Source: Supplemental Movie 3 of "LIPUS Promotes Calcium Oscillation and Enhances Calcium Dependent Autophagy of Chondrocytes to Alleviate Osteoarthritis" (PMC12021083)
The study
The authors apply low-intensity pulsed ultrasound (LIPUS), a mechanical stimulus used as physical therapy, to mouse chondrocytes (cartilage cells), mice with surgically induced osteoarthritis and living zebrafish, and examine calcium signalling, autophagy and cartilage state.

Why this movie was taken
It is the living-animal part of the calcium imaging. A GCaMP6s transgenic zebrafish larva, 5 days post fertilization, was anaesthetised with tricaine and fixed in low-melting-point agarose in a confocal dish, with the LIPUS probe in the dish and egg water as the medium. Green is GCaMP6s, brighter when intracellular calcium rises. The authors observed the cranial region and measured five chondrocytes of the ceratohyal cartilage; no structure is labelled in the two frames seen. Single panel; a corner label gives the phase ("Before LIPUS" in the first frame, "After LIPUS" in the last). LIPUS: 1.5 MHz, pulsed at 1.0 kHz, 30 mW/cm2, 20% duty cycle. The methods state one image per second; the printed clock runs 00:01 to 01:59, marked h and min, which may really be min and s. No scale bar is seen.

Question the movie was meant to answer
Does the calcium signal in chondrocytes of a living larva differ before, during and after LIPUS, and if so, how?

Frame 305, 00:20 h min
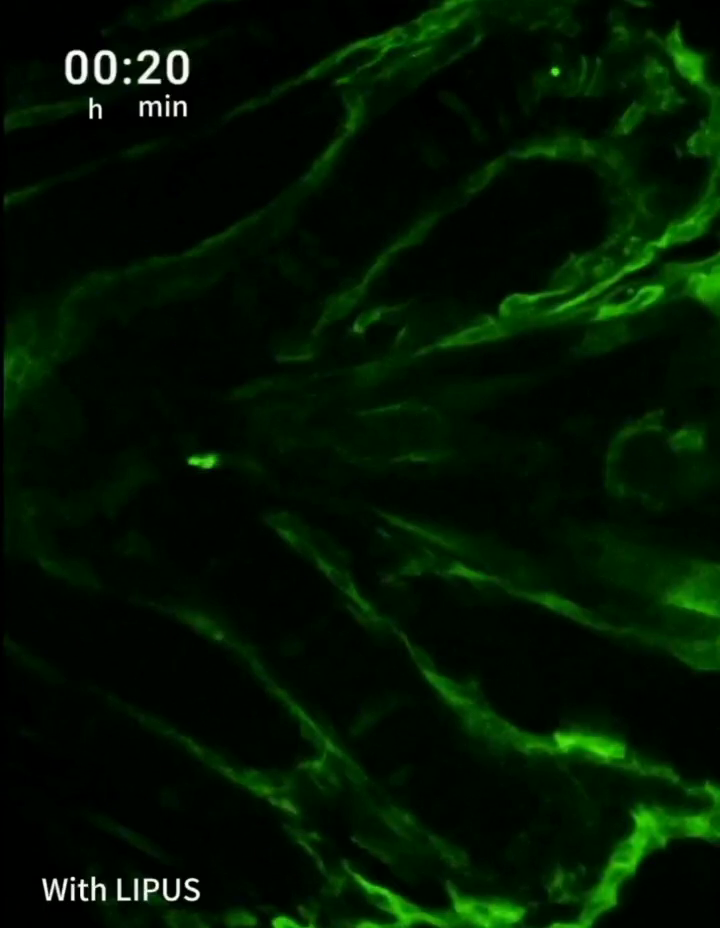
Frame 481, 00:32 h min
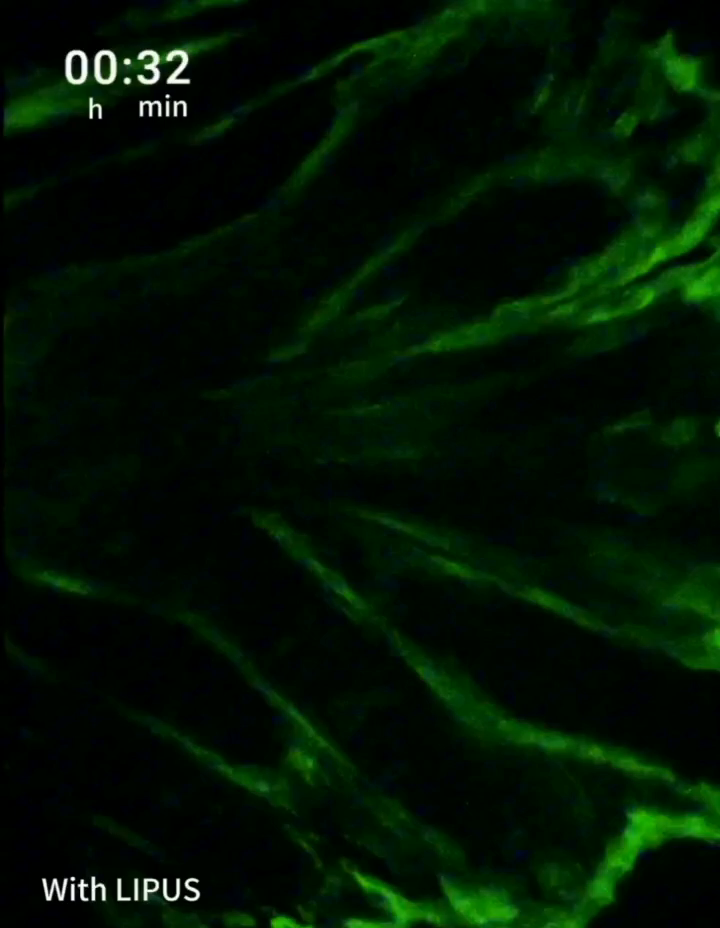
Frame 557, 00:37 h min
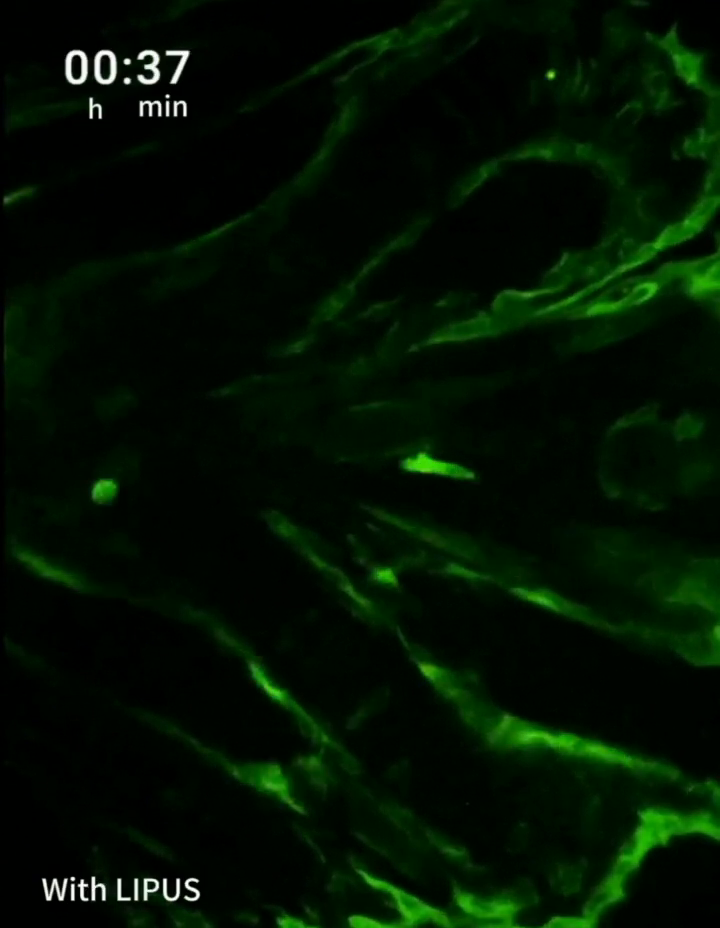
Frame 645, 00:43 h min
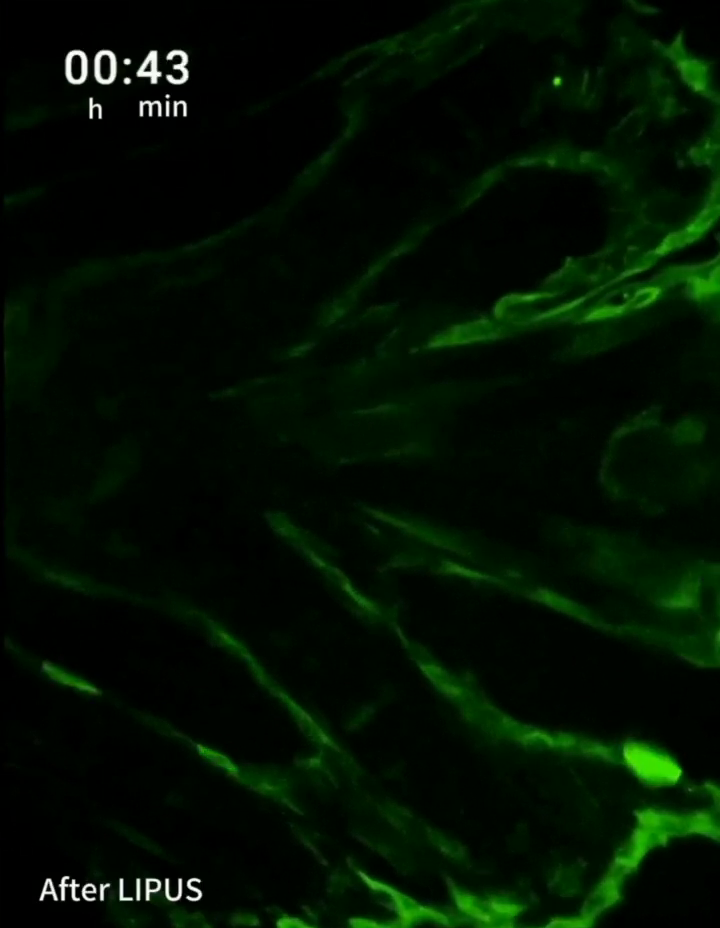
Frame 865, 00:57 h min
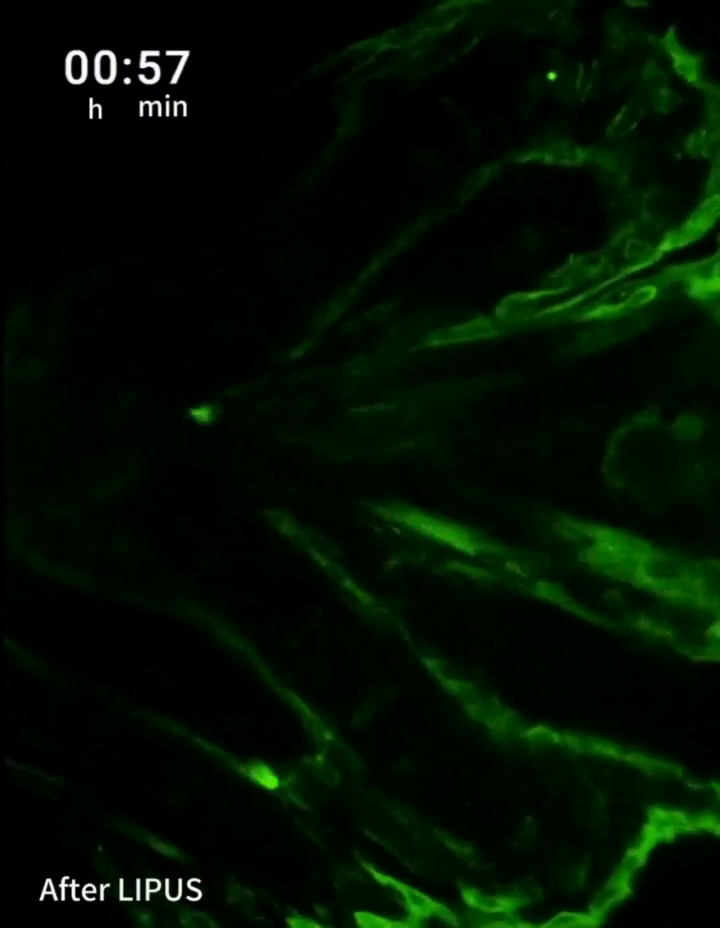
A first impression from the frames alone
Chondrocyte-like pulses cluster with muscle events. Seen: the crossbar and oval cell fire with the muscle strip on their side at 00:54-00:55; crossbar and oval cell fire near the muscle event at 01:14; crossbar and block-shaped cell follow a larger jolt at 01:18; cells fire after strand flashes at 01:30 and 01:50. My earlier count put 11 of 21 chondrocyte-like pulses with or just after a visible muscle event, against three or four expected by chance. The cell at 01:44 fired alone, so the link is not strict. Known from other work: pressing on chondrocytes opens mechanosensitive channels. Inference: the larva's own muscle may load the cartilage and evoke single-cell calcium pulses, and would then confound a LIPUS comparison. Movement through focus is the main rival.

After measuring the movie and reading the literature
Two cartilage cells fire with muscle twitches
In one anaesthetised fish larva, calcium flashes in two of seven cartilage cells coincided with the animal's own muscle events more often than chance, but which came first and whether muscle force is the cause were not tested.

The limits come first. This is one larva, with no muscle block, reference label or sham-treated fish. The coincidence between cartilage pulses and muscle is carried by two of seven cells; without them 3 of 11 episodes follow a muscle event against 2.0 expected. Samples are 12 s apart, and the excess lies mainly within one sample (7 of 21 against 1.3). Strictly later pulses are not above chance (6 of 21 against 3.7), nor are strictly earlier ones (6 against 3.6). The order of events is therefore not shown for the population.

Within those limits the first reader's count stands. Scored independently, 11 of 21 pulse episodes began within 24 s of a muscle event, where local shuffling gives 3.7. The result survives changes of pulse threshold and muscle threshold, and removal of either carrier cell alone.

The persuasive cell is the slender crossbar, the paper's ROI1. Six of its eight pulses fall within 24 s after a muscle event and none in the 36 s before. Five of eight accompany the lower muscle strip, one of them possibly movement, and none the upper strip. In raw frames a sharply outlined bar appears with the strip flash at 823, 946 and 1111, and about 24 s after the jolt at 1174. At 01:14 four cells light with one strip flash, although another began a sample earlier.

Focus change is unlikely for the large pulses: cell signal dips during jolts, and strip flashes without displacement still coincide (6 of 21 against 2.0), though that subset loses significance without the crossbar (3 of 18). Small block-cell rises probably are movement.

The cause is untested. Muscle loading would explain the crossbar, but displacement does not predict episodes, 21 of 36 muscle events have no pulse, and a same-side rule fails. A shared nervous or stress signal fits nearly as well. Cultured chondrocytes pulse without muscle in 8 of 110 and 19 of 79 cells, so spontaneous firing must contribute. I give loading about one in three.

The paper shows these pulses in Fig 2F-G and attributes them to LIPUS; I found no muscle analysis. Both large pre-LIPUS pulses also came with muscle flashes, so muscle is an uncontrolled variable, not a proven confounder. Compression-evoked chondrocyte calcium is known in explants (PMC4282695). What remains new is a natural-muscle coincidence in two cells of one live larva.

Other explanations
1) Shared neural, stress or hypoxic drive on muscle and cartilage (0.25). For: coincidence within one sample; other tissue cells flash too; jolts without strip flash do not predict episodes. Against: the crossbar pairs with one strip only. Not excluded.
2) Movement through focus (0.15 for the large pulses). For: small block-cell rises at 57.7, 90, 102 and 110 min are likely movement, and the block cell is one of the two carriers. Against: mean cell signal dips in the displacement frame; strip flashes without displacement still coincide (6/21 vs 2.0); at 1180 and 1651 the field has recovered when the bar is lit; 118-119 min jolts light nothing.
3) Light scatter from the flashing muscle (0.05). For: same-sample coincidence. Against: ring subtraction, sharp cell outline, longer duration than the flash.
4) Chance, with seven cells and two chosen afterwards as carriers (0.15). Against: jitter and circular-shift tests for the whole set.
5) LIPUS acting directly: not excluded for the rate change. Pulses >=20 grey levels: 2 before, 2 during, 18 in the 80 min after. The two pre-LIPUS pulses (block cell, 14.7 and 17.1 min) came 0-12 s after top-left muscle flashes.

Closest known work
Nearest: PMC4282695 (opened, passages): compression of intact rabbit cartilage evokes chondrocyte calcium signals. Same: load and calcium in intact cartilage. Differs: explant and indenter. Left as new: natural muscle events coinciding with pulses in two chondrocytes of one living larva.
PMC6148067 (opened, passages): live mouse knee loaded by stimulated muscle, chondrocyte death; no calcium in the passages returned.
PMC5560048 (opened, passages): immobilised zebrafish larvae, jaw-joint Wnt activity; no acute chondrocyte calcium.
PMC12021083 (opened): same movie, no muscle analysis.
PMC5719003 (abstract only): spontaneous calcium signalling in in situ human chondrocytes.
PMC11118826, PMC9518861 (abstracts only): movement artefacts in fluorescence imaging.

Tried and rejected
Unfiltered blob detection (201 events) was dominated by a bright dot moving with the tissue. Displacement as predictor: 7/30 pulses vs 3.2, p=0.04, but 2/21 episodes vs 2.2. Same-side rule failed: upper cells with lower strip 3/11 vs 0.4, with upper strip 1/11. Oval cell alone with lower strip: 2/7 vs 0.9, p=0.23. My first claim that pulses follow muscle in general was withdrawn: delayed-only 6/21 vs 3.7. Small peaks in unregistered circular ROIs like the paper's: 124/160 coincide with whole-field changes that cover 47% of frames, control discs 115/202; cells 15, 33 and control discs 24, 35 peaks before and during LIPUS; controls not proven inert. Muscle events before/during/40-60 min: 4, 6, 9, too few to say LIPUS changes them; median motion 0.050 to 0.112 px.

